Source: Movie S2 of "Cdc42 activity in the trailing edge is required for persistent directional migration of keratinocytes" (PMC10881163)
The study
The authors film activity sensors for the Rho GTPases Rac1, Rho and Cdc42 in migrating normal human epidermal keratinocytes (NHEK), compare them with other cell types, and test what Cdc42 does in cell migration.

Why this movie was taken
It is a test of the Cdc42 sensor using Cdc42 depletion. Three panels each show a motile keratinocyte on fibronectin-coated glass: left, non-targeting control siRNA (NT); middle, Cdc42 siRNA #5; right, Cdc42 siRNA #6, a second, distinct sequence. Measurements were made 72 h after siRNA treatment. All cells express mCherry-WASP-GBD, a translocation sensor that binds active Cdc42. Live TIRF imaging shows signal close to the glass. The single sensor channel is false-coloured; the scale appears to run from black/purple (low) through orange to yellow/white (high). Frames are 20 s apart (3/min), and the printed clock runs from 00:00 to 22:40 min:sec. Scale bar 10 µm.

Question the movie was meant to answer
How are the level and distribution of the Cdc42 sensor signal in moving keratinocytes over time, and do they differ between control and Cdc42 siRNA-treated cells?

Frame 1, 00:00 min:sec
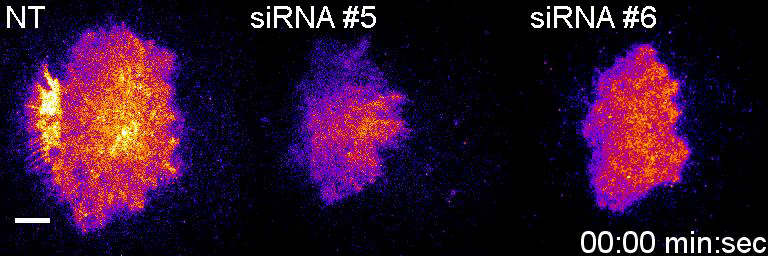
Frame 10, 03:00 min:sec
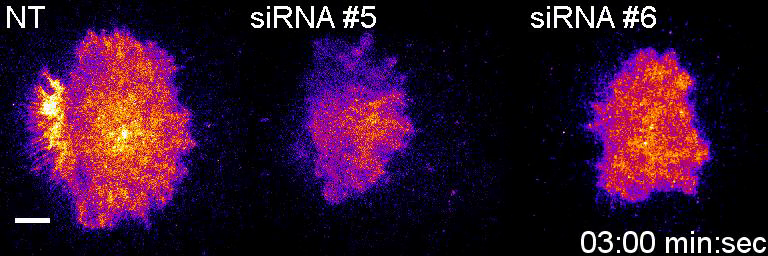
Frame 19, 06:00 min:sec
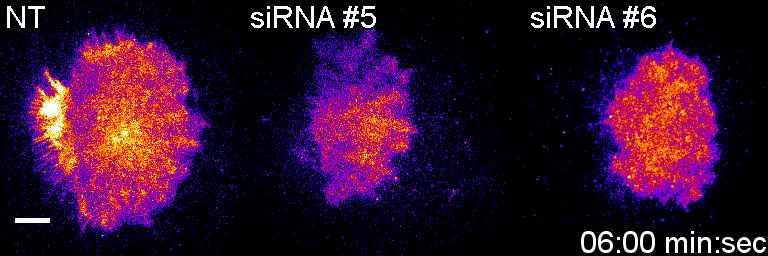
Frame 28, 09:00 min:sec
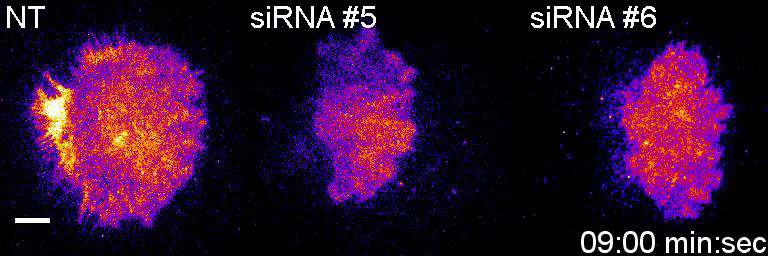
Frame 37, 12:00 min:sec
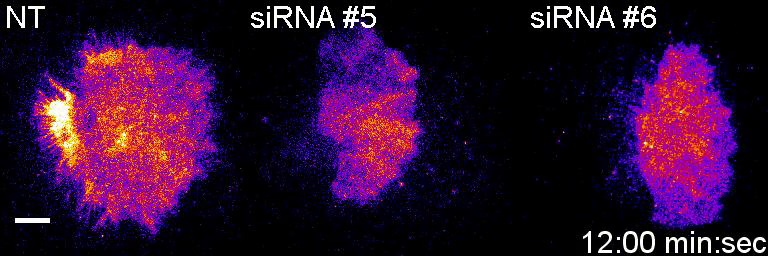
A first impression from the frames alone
Active-Cdc42 sensor stays at the rear of the control cell, not the front, and no comparable band forms with either siRNA. Seen: the control's brightest sensor domain lies on the edge bearing retraction fibres. It lasts the whole movie and moves slowly with that edge, while the advancing margin stays dim. Neither depleted cell forms a comparable band, although both have retreating edges. Established: active Cdc42 is usually linked to the front and to actin assembly in many cell types. Inference: these keratinocytes may activate or retain Cdc42 at the rear. Loss with two distinct siRNAs argues against a signal set by rear geometry alone. Folded or crowded membrane in the control's anchored tail is still possible, because the depleted cells do not form such a tail.

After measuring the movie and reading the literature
Active Cdc42 sits at the keratinocyte's rear
In crawling human skin cells, the sensor for the active form of the protein Cdc42 glows most strongly at the retreating back edge, and cells depleted of Cdc42 lack the strong band, as the source paper already reports in its title, text and figures.

A crawling cell usually concentrates active Cdc42 where it pushes forward. The first reader noticed that in the control keratinocyte the Cdc42 sensor is instead brightest at the back, and that neither Cdc42-depleted cell forms a comparable band. Both statements hold, with one qualification.

Some tests the claim needs cannot be run here: a binding-dead sensor, a membrane marker, rescue, and an independent sensor. I found none in the paper. What follows is localisation, not mechanism.

In the control cell the left edge retreats while the right advances, and the bright band moves with the retreating edge in 7 of 7 sampled frames. Along the direction of travel the rear is brighter than the front in 9 of 9 frames, on average twofold. Part of the growing contrast comes from a falling cell median. In siRNA #5 rear and front are about equal (4 of 9 frames, ratio 0.97). In siRNA #6 the band never reaches the control's brightness, but a weak rear gradient builds late, to 1.49 times the line mean. So 'no comparable band' is right; 'no rear enrichment' would be wrong. Intensities come from inverted false colour.

Five of five control or untreated keratinocytes that I measured show the rear peak, across S1, S2, S3, S5 and S7; a sixth, in S7, is weak by eye. Two of two fibroblasts show the reverse, and A431 is mixed. The automatic measure first failed on S5 and was replaced by outlining the cell in its second channel.

The main rival is thick or folded membrane in the anchored tail. The paper's EGFP-normalised profile, still about 1.6 at the rear, weakens it (Fig. 1A). Cytoplasmic EGFP does not exclude folds, and the one Rho-sensor cell has a mild rear bias of 1.23. Depletion also reduces acto-myosin flow (Fig. 3D, marked significant for #5 only), so some sensor loss may be indirect.

None of this is new. The source paper is titled 'Cdc42 activity in the trailing edge is required for persistent directional migration of keratinocytes'. Its Results cite this very movie, and Fig. 1C plots averages for NT, #5 and #6 from more than 29 cells. The nearest other paper opened measured Cdc42 during fibroblast edge retraction.

All that remains is the faint late gradient in one #6 cell, which residual Cdc42 or optical thickness could produce. Score low: correct observation, correct reading, already the headline of the source.

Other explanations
1. Thick or folded membrane, or closer contact at the anchored tail, as the sole cause: 0.07. For: NT has a fibre-bearing tail, #5 and #6 do not; the Rho sensor cell shows a mild rear bias (1.23). Against: the EGFP-divided profile keeps the peak while the Rho average is only about 1.2 at the rear (Fig. 1A); the Rac cell is front-biased, 0/9. Cytoplasmic EGFP does not fully exclude folds.
2. Depletion removes the rear structure, so sensor loss is partly indirect: 0.3, compatible with the main account. For: net acto-myosin flow falls (Fig. 3D; only the #5 comparison carries a significance mark). Against: #5 and #6 still have retreating edges.
3. Saturation or display scaling: below 0.03. Fig. 1C shows one scale bar for the three panels and its line-normalised averages agree.
4. One unusual control cell: below 0.02. Fig. 1F classes about 80% of NHEK as enriched in retractions.
5. The weak late #6 gradient is residual Cdc42, against thinning or poor contact at the spreading front: undecided, one cell.

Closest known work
PMC10881163 (opened): same finding, same movie, same interpretation, with population data; nothing of the main claim is left as new. PMC4766498 (passages opened): FRET Cdc42 in fibroblasts, activity at the cell edge intensifying through induced protrusion, stalling and retraction; differs in being an acutely manipulated fibroblast edge, not a stable keratinocyte rear. PMC7380942 (abstract opening only): high RhoA and low Rac1 at the rear, not Cdc42. PMC3940853 (abstract opening only): review of MRCK kinases regulating actin-myosin.

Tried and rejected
The broad left/right 20 px ratio did not separate NT from late #6; line profiles and a fixed bright threshold did. The automatic displacement axis failed for S5: it gave a backward displacement and 0/9, because a fixed mask on the dimming sensor over uneven background shrank towards the band. Outlining the cell with the N-WASP channel gave an advancing right edge (192 to 227 px) and a left rear peak in 5/5 frames (seen). My earlier statement that the S1 Rho cell has no rear bias was too strong and is corrected. Four searches found no earlier keratinocyte report; they cover only open titles and abstracts.

